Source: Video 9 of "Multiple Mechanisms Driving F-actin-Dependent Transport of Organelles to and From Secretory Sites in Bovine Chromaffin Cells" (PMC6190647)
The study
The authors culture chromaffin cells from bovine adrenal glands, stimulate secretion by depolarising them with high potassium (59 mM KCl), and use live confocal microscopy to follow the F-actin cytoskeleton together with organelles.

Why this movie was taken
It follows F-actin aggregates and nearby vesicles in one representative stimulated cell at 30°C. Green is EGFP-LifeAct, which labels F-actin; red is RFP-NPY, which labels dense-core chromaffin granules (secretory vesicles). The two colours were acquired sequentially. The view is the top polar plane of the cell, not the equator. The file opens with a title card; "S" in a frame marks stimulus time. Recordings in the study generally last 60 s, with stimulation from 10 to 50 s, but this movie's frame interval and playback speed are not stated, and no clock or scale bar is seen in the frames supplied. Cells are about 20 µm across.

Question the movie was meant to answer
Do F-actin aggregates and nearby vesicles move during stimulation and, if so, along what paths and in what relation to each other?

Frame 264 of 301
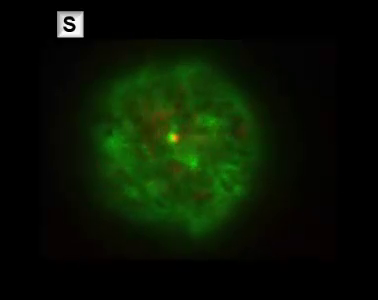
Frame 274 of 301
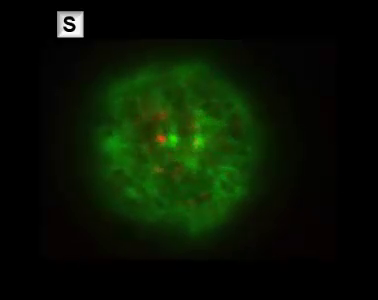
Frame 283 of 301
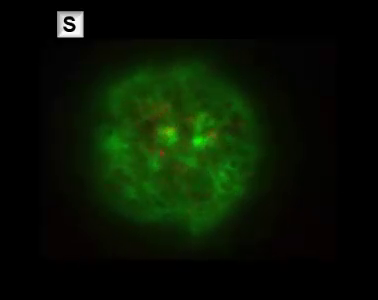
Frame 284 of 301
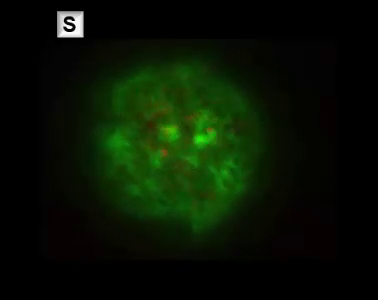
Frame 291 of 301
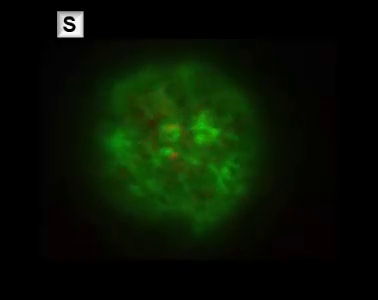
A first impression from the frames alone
A granule circles a nearly stationary F-actin knot instead of being pushed by a trailing tail. The frames show the NPY spot to the right of its LifeAct knot at 264, below right at 267, clearly to the left at 274, upper left at 276 and along the top at 283. The knot moves much less than the granule, spacing is not constant, and no actin link is resolved at 274. A comet pushing from behind should keep actin opposite the direction of travel and move with its cargo (established for actin-propelled bodies). Circling looks more like motor-driven movement over curved filaments, or a bound pair tumbling through depth and seen in projection (inference). The card's 'helicoid' actin movement with consequent granule displacement does not describe this order, because the granule moves and the actin stays.

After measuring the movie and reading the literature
Actin builds up behind a looping granule
A secretory granule loops part of the way round a nearly still clump of actin, and new actin brightens along its path about five frames after it passes, so the still clump looks more like the granule's delayed footprint than a hub it circles.

The first reader saw a granule circle a nearly still actin knot and took this as evidence against comet propulsion. The partial loop is real, in one of three pairs in one cell. The explanation does not hold up well.

In frames 264-279 the granule travels 38 pixels and turns 234 degrees about a knot that wanders about 1 pixel rms. Only one red spot lies on that path. It is not a sustained orbit: the granule recrosses the knot in 257-263, and before that the actin moves further than the granule. Turns of random sign give such a sweep in 6.6% of trials, and 0.6% with the same reach and return; the window was chosen after viewing.

The decisive test was to watch each place the granule had visited. Actin brightens there afterwards. Across pixels, green follows red by 5 frames in the first pair and 6 in the other two, the second pair weakly. On the loop, all 11 positions gained 26-67 grey levels within eight frames; random places gained a median of 2, with a 99th percentile of 16. Both colours show the same whole-cell jump at frame 284, so the delay is not a shift between channels. In Video 8, the one granule measured passes five chosen sites and actin rises after it at each.

So the 'still knot' is best read as where the granule dwelt several frames earlier. Classic comet tails also stay in place as the cargo moves on, so a still knot is no argument against a comet. Some evidence cuts the other way. The path rotated by -60 degrees also lands on rising actin, more strongly than the true path, so the rise is broader than the track. The granule moves inward at 273-276, and no actin link is resolved at 272-274, so pushing is not shown either. A motor could move the granule while actin merely follows. Granule-driven assembly is inferred; without inhibitors, depth or a resting two-colour cell, cause and force are untested.

The paper plots the loop in Fig. 8E and calls it helicoid propulsion. Fig. 8B shows red then green at one place for the Video 8 granule. New actin on chromaffin granules is known from permeabilised cells. What remains new is modest: the delay in three pairs of movie 9, including along a curve, and the footprint reading of the knot. Raw movies of the 11 reported comets, with an Arp2/3 or myosin inhibitor, would show whether actin drives or follows.

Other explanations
1. Motor-driven or tethered movement around a pre-existing still actin knot (first reader), about 15%. For: tangential 28 px vs radial 20 px, inward motion at 273-276. Against: new actin rises along the loop, which a fixed track does not predict. A motor moving the granule while actin follows passively is not excluded.
2. Push by trailing actin (authors), for which the delay is expected; a sub-case of the best explanation, perhaps half of it. For: Video 8, nearly straight departure, bearing 142-179 degrees, with green behind. Against: widest spacing with no resolved link at 272-274, then inward motion.
3. Random wander: shuffled turns give a sweep of at least 234 degrees in 6.6% of runs, 0.6% with the same return and reach, with the window chosen after viewing. So a directed loop is not proven.
4. Rigid pair tumbling, about 3%: brightness does not follow spacing (rho -0.18, p 0.28), and new actin appears. Not decisive without depth.
5. Colour time offset or drift, about 3%: common jump at 284; lag x velocity fit R2 0.03.
6. Linked identities, about 5%: one 6 px step at 269-270.
7. Actin coat on a fusing granule: may explain pair 1's last rise with red loss, but not Video 8 or pair 3, whose granules travel on.

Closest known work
Nearest: PMC6190647 (source, opened): the loop in Fig. 8E, and the red-then-green order in Fig. 8B for one other granule, read as nucleation and propulsion. Left as new: the same order measured in movie 9's three pairs, along the loop, and the still knot explained as a delayed footprint.
PMC4047038 (opened): newly formed actin colocalises with chromaffin granules at 10 uM calcium in permeabilised bovine cells; fixed, no time order.
PMC5748413 (opened, passages): same group's review; F-actin trails, myosins II, V and VI; no comet or orbit passage returned.
PMC3906151 (opened, passages): free, caged and directed granule motion in stimulated bovine chromaffin cells; no actin-delay measurement in what I read.
PMC4661413 (opened, passages): F-actin and vesicle recruitment in PC12; no loop.
PMC3891563 (opened, passages): baculovirus comet-tail structure; different cargo.
PMC5461480 (abstract only): myosin Va liposomes turning at actin intersections in vitro.

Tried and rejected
My first draft called the actin change a 'hop' in two pairs and favoured a motor or tether; testing every visited site showed delayed actin at most of them, so I changed the reading. Lag x velocity, drift, tumbling and continuous orbit: see details. Pair 2 bearings dropped (dim spot crossing the knot centre). Pair 3 green track dropped because it stayed on the old focus. Video 8 tracks after frame 101 dropped because the tracker changes granule. The first hop numbers only partly corrected drift; fully corrected values are used. No speeds or lag in seconds, because movie 9's frame interval is unknown.

